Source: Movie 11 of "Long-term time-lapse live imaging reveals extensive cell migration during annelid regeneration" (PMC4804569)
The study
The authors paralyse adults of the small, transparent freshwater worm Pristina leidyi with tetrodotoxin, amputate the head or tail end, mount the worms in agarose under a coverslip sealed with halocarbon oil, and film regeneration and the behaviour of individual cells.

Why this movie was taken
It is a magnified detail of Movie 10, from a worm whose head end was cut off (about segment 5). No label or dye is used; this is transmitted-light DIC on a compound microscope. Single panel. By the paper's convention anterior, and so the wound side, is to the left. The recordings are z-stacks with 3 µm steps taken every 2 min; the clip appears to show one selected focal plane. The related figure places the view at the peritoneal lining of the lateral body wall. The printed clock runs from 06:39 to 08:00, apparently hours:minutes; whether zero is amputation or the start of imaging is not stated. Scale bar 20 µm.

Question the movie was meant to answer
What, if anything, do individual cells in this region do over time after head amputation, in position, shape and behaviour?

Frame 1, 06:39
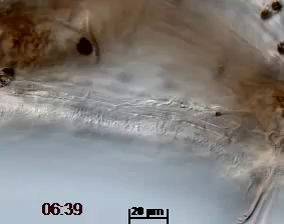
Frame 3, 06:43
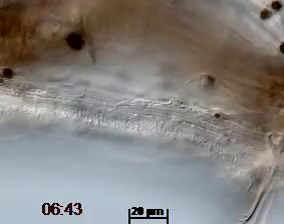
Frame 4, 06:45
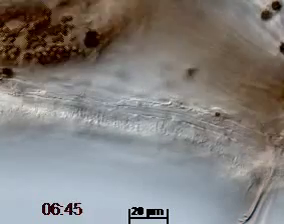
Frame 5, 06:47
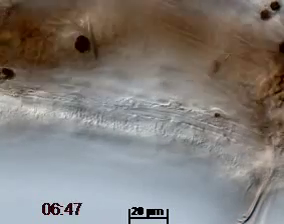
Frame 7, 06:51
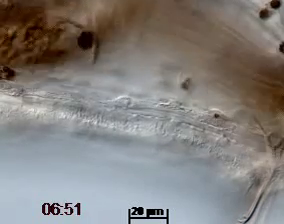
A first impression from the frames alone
A crawling cell stops on the peritoneum, rounds and divides within about 15 minutes, then both halves settle back. Seen: one profile is followed toward the wound. It thickens at 07:19-07:21 and is a sphere about 10 µm across by 07:25-07:27. It lengthens at 07:34 and is replaced by two smaller touching spheres at 07:36, which flatten from about 07:40. Migration and proliferation therefore occur in the same cell far from the cut surface, so a migrating pool could amplify on the way. Inference: the loss of the round inner body after 07:19 may mark nuclear breakdown. A time from rounding to cleavage of about 12-15 min would be fast for a somatic cell.

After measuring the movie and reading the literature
A crawling worm cell pauses, rounds, divides
In a worm that has just lost its head, one cell crawling along the body wall stops, rounds up and splits into two, just as the paper itself reports for this movie.

What could not be tested comes first: there is no chromatin label, no z-stack and no independent second movie. Everything below is one cell in one worm.

A low, spindle-shaped cell crawls along the inner face of the body wall toward the cut head end, about 20 µm in 24 min (same track). It then makes no net advance for about eight minutes, even slipping back about 2 µm, thickens at 07:17-07:21, and is a sphere about 10.5 µm across by 07:25-07:27. At 07:32 a single vertical band crosses the sphere, weaker or absent two minutes either side. The sphere lengthens at 07:34, and at 07:36 two smaller touching spheres stand in its place. They flatten from about 07:42. The first reader's description is correct.

Artefacts do not explain it. Sideways drift is at most 0.6 px per frame. The focal plane changes at frames 25-26 and 31-32, but the split falls between 28 and 29, inside one plane. A sphere template over all 241 frames of the parent movie scores highly only at this event.

The best explanation is a normal mitosis of the cell type the authors call a slider. The band lies at right angles to the later separation, as a metaphase plate should. That it is chromatin, and that the vanished inner body means nuclear breakdown, are inferences. Measured daughter sizes are too unstable to test volume conservation, and the inner body is still visible at 07:17, so its loss is not sharply timed.

The wider claims are not supported. The wound is out of view, so 'far from the cut' is not shown; the authors filmed the segments nearest it. Amplification of a migrating pool is not supported by two divisions in nine worms, which the authors call infrequent. Eleven to nineteen minutes from rounding to cleavage has no annelid benchmark that I could find.

Most importantly, this is the movie's stated content. The text describes a slider that stops, rounds up and divides; Fig. 7e shows the same event with the presumed plate at 12 min and cleavage at 16 min. Figs 5 and 6 plot slider displacement and speed but not division. In fixed Enchytraeus, neoblasts that divide and then migrate together were already described.

What remains is small: the pause before rounding, and that in this clip the daughters do not visibly resume migrating, although the paper says daughters did.

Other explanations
(1) A second sphere drifts in beside an undivided one: about 1%. Against: one larger sphere is replaced by two smaller ones, after lengthening and a central band, with nothing seen approaching in the 2-min frames.
(2) A change of focal plane reveals two cells already there: about 1%. Against: planes switch at frames 25-26 and 31-32, while the split falls at 28-29 within one plane.
(3) The sphere is a different cell from the crawler (e.g. a roller landing): about 2%. For: frame 19 is poorly focused and inner-body tracking weakens in frames 19-21 (0.65-0.74). Against: the profile changes continuously at the same x through frames 20-23.
(4) Dying cell fragmenting: under 1%. Against: two smooth, similar halves that reattach and spread.

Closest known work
Nearest: PMC4804569 (opened; the source). Same cell, same event, same conclusion; what is left over is only the pause and timing read from one cell.
PMC3353931 (opened at passages): fixed Enchytraeus japonensis; neoblasts near fragment ends divide and both daughters migrate together. Same theme; differs in being still shots, with division before departure rather than in transit.
PMC5911572 (opened at passages): Capitella, indirect EdU evidence of migration; cites the source paper for live imaging; no live division in the passages read.
PMC7423972 (opened at passages): review of mitotic rounding in general.
PMC11014941 (opened at passages): Pristina cell atlas; no live division in the passages read.

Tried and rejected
Second division in Movie 10: kymograph of frames 60-241, sampled frames and a sphere template over all 241 frames; none found, while the known event is recovered at 0.83-1.0 against at most 0.68 elsewhere. The frame-227 template gives false highs up to 0.75 on a brown granular cell, so it is a weaker negative; divisions outside the displayed plane cannot be excluded.
Movies 8 and 9: sparse samples show sliders but no sphere pair; too sparse to count as negative.
Volume conservation: unreliable fits.
Inner-body tracking with the frame-9 template jumps to background in frames 5-6 and after 18, and the frame-12 template mis-locks in frames 6-7 and 19-21; only the frame-16 template gives a continuous track.
Searches for mitotic timings and for live division of migrating cells elsewhere returned nothing directly comparable. Raw movies of uncut controls are not released (Movie 6 is a track plot; not opened).

